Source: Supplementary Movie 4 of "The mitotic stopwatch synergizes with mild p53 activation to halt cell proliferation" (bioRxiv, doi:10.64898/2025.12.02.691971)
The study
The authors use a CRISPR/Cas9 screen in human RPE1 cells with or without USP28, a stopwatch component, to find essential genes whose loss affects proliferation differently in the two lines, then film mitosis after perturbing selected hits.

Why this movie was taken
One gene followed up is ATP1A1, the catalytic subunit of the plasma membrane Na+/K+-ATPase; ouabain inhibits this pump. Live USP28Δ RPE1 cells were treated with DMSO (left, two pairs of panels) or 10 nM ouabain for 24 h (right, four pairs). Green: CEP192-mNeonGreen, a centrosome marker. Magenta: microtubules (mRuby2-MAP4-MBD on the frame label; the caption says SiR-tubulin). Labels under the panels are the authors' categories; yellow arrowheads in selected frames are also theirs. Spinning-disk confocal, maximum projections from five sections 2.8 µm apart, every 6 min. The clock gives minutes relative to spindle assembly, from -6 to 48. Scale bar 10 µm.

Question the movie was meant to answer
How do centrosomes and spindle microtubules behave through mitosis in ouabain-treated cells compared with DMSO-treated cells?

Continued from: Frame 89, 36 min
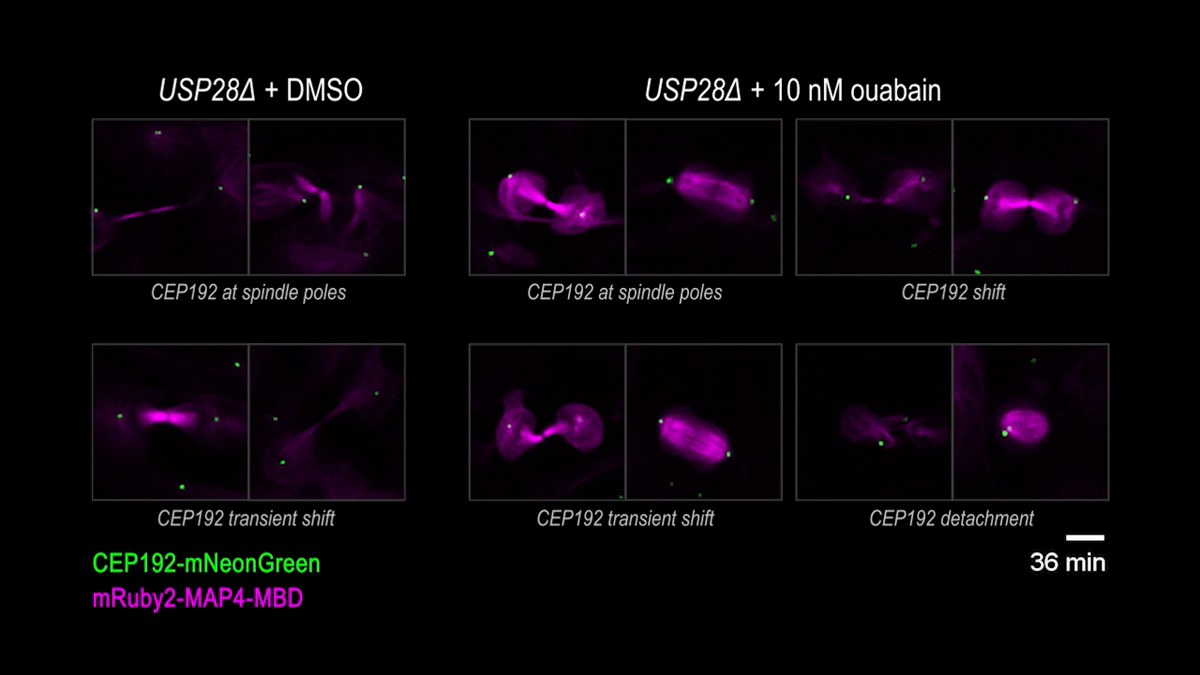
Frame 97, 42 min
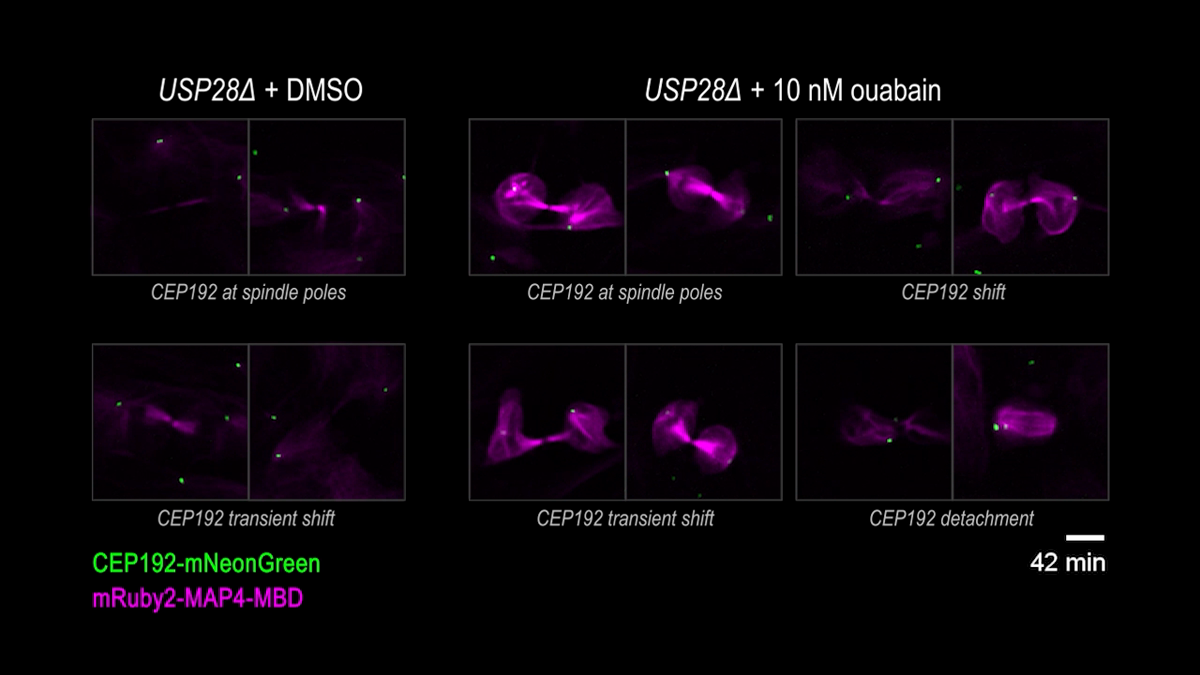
The last waiting cell, the second "detachment" cell, now appears to enter anaphase with both centrosomes at the same end. Its barrel has lengthened from about 12 to 15 µm, with both CEP192 foci beside one end and none at the other. This makes spindle tilt a less likely reason for their closeness at 36 min, and shows that a pole without a CEP192 focus can still support elongation, probably through midzone sliding and minus ends focused by NuMA and dynein. If the furrow cuts midway, one daughter will receive both centrosomes.

The second "at poles" and second "transient shift" cells have compressed their midzones into central bundles and keep one centrosome per half, so earlier slight offsets did not spoil partition here either.

In the first "at poles" cell, a centrosome now sits near the bridge rather than at the outer end, as one did earlier in a DMSO cell. Centrioles of other epithelial cells also become mobile during cytokinesis and occasionally approach the bridge (PMC2893098), so I would not call it detachment. The same may apply to the first "shift" cell, which still keeps one centrosome beside its bridge.

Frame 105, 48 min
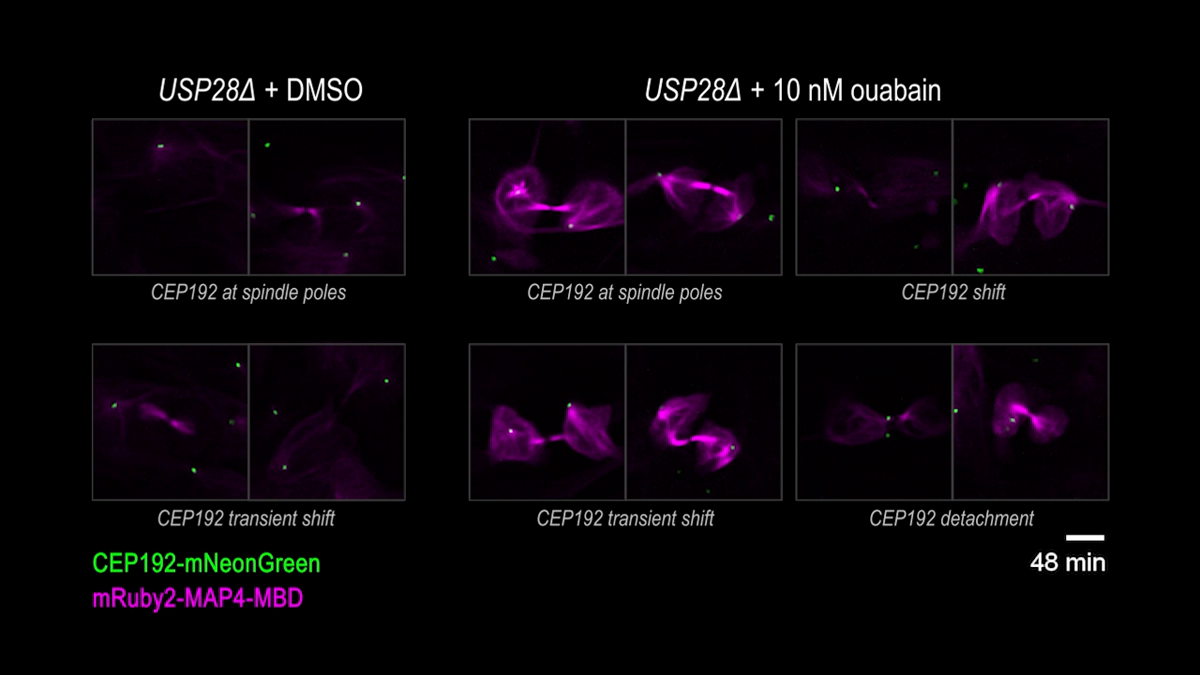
The second "detachment" cell has now furrowed, and both of its centrosomes appear to lie in one half. Its barrel has become a bent central bundle between two lobes: one holds a bright CEP192 focus and a fainter one about 2.5 µm away, the same spacing as the pair at 42 min, and the other lobe shows none. Centrioles of a single centrosome can part during cytokinesis (PMC2893098), but these two foci were already together before the furrow formed, so they are probably both centrosomes. The second is dim, perhaps because pericentriolar material is shed at mitotic exit or the focus has left the imaged sections, and abscission is not seen, so inheritance is likely rather than proven. The bright foci outside the cell belong to its neighbours, where foci have been visible since before spindle assembly. Cleavage evidently went ahead without a centrosome at each pole, probably positioned by midzone signals such as centralspindlin and Ect2.

In the first "detachment" cell, both foci sit at the narrow junction between daughters, so their inheritance is still undecided.

The other ouabain cells are finishing cytokinesis. The second "at poles" cell has fans of microtubules growing from its CEP192 foci, and the first has a star-shaped aster in one daughter, so these centrosomes still organise microtubules. Across these selected cells, ouabain is associated with persistent loss of centrosome anchoring in some, while bipolarity, anaphase and furrowing remain possible.

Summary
Centrosomes nucleate microtubules, motors and crosslinkers build a bipolar spindle, and dynein with NuMA probably tether the centrosomes to its focused minus ends. At -6 min every cell had paired CEP192 foci, closer together and with thicker microtubule bundles in most ouabain cells. Most cells had bipolar arrays at 0 min, and the ouabain laggards had largely caught up by 6 min.

At 6 min some centrosomes sat off their poles in both conditions, by up to about 3 µm. The DMSO centrosomes had largely realigned by 12 min and were unmarked at 24 min, when six ouabain cells carried arrowheads. Offsets were only about 1 µm in three of these, but clear in the first "shift" cell and both "detachment" cells.

DMSO cells had elongated or gone further by 18–30 min, and ouabain cells by 24–42 min. Detached centrosomes did not block this. In one cell both foci lay beside the dividing midzone, and in another both gathered at one end by 36 min and lay in the same half after furrowing at 48 min. By then all cells had furrowed or were finishing division. Microtubules and motors can thus drive segregation even when centrosome anchoring fails.

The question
The movie answers this partly. In DMSO, centrosomes stay at or near the poles through metaphase, with early offsets that correct (6 to 24 min), and accompany separating half-spindles outward; only in cytokinesis do some drift toward the bridge (24 and 30 min). Under ouabain, some centrosomes behave this way, but others stay displaced or leave the pole (24 and 36 min), and two cells risk unequal inheritance (36 and 48 min). Spindles nevertheless become bipolar, elongate and furrow. This favours weakened centrosome–pole attachment over failed spindle assembly. In the paper's companion movie, inducible ATP1A1 knockout without ouabain also detaches centrosomes, which argues against an off-target drug effect. The authors chose two or four cells to represent their conditions and categories, so the movie cannot give frequencies. It also cannot show how pump loss acts, and projection may distort small offsets.

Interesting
First, detachment may create daughters with no centrosome or two. This is likely in the second "detachment" cell, whose paired foci stay together from 36 to 48 min, but the second focus is dim at the end and abscission is not seen. Following daughters with a centriole marker would test it. In other work, centrosome loss and other causes of prolonged mitosis activate USP28–53BP1–p53 (PMC4946878), so comparing USP28-positive siblings would show whether acentrosomal daughters arrest.

Second, that cell's inner focus moved from the far half of the spindle (24 min), through its middle (30 min), to its partner's end (36 min). Dynein transport along spindle microtubules could explain only the last part, since minus ends in the far half point the other way; pulling by the partner's aster or the cortex is an alternative. I have low confidence given the six-minute gaps. Faster volumetric imaging, with acute dynein or NuMA depletion, could decide.

Third, before spindle assembly most ouabain cells look compact, with centrosomes 3 to 7.5 µm apart (5 to 13 µm in DMSO) and thick bundles leaving them (-6 min), and anaphase tends to come later. Strong centrosomal nucleation before the poles part could link these, through altered volume, ions or pump signalling; low-dose ouabain separates centrosomes from nuclei through ERK1/2 in RPE cells (PMC5560699). I am moderately sure of the appearance, but not of its cause. Unselected cells with measured volume, aster strength and mitotic duration, plus an ouabain-resistant ATP1A1 rescue, would test it.

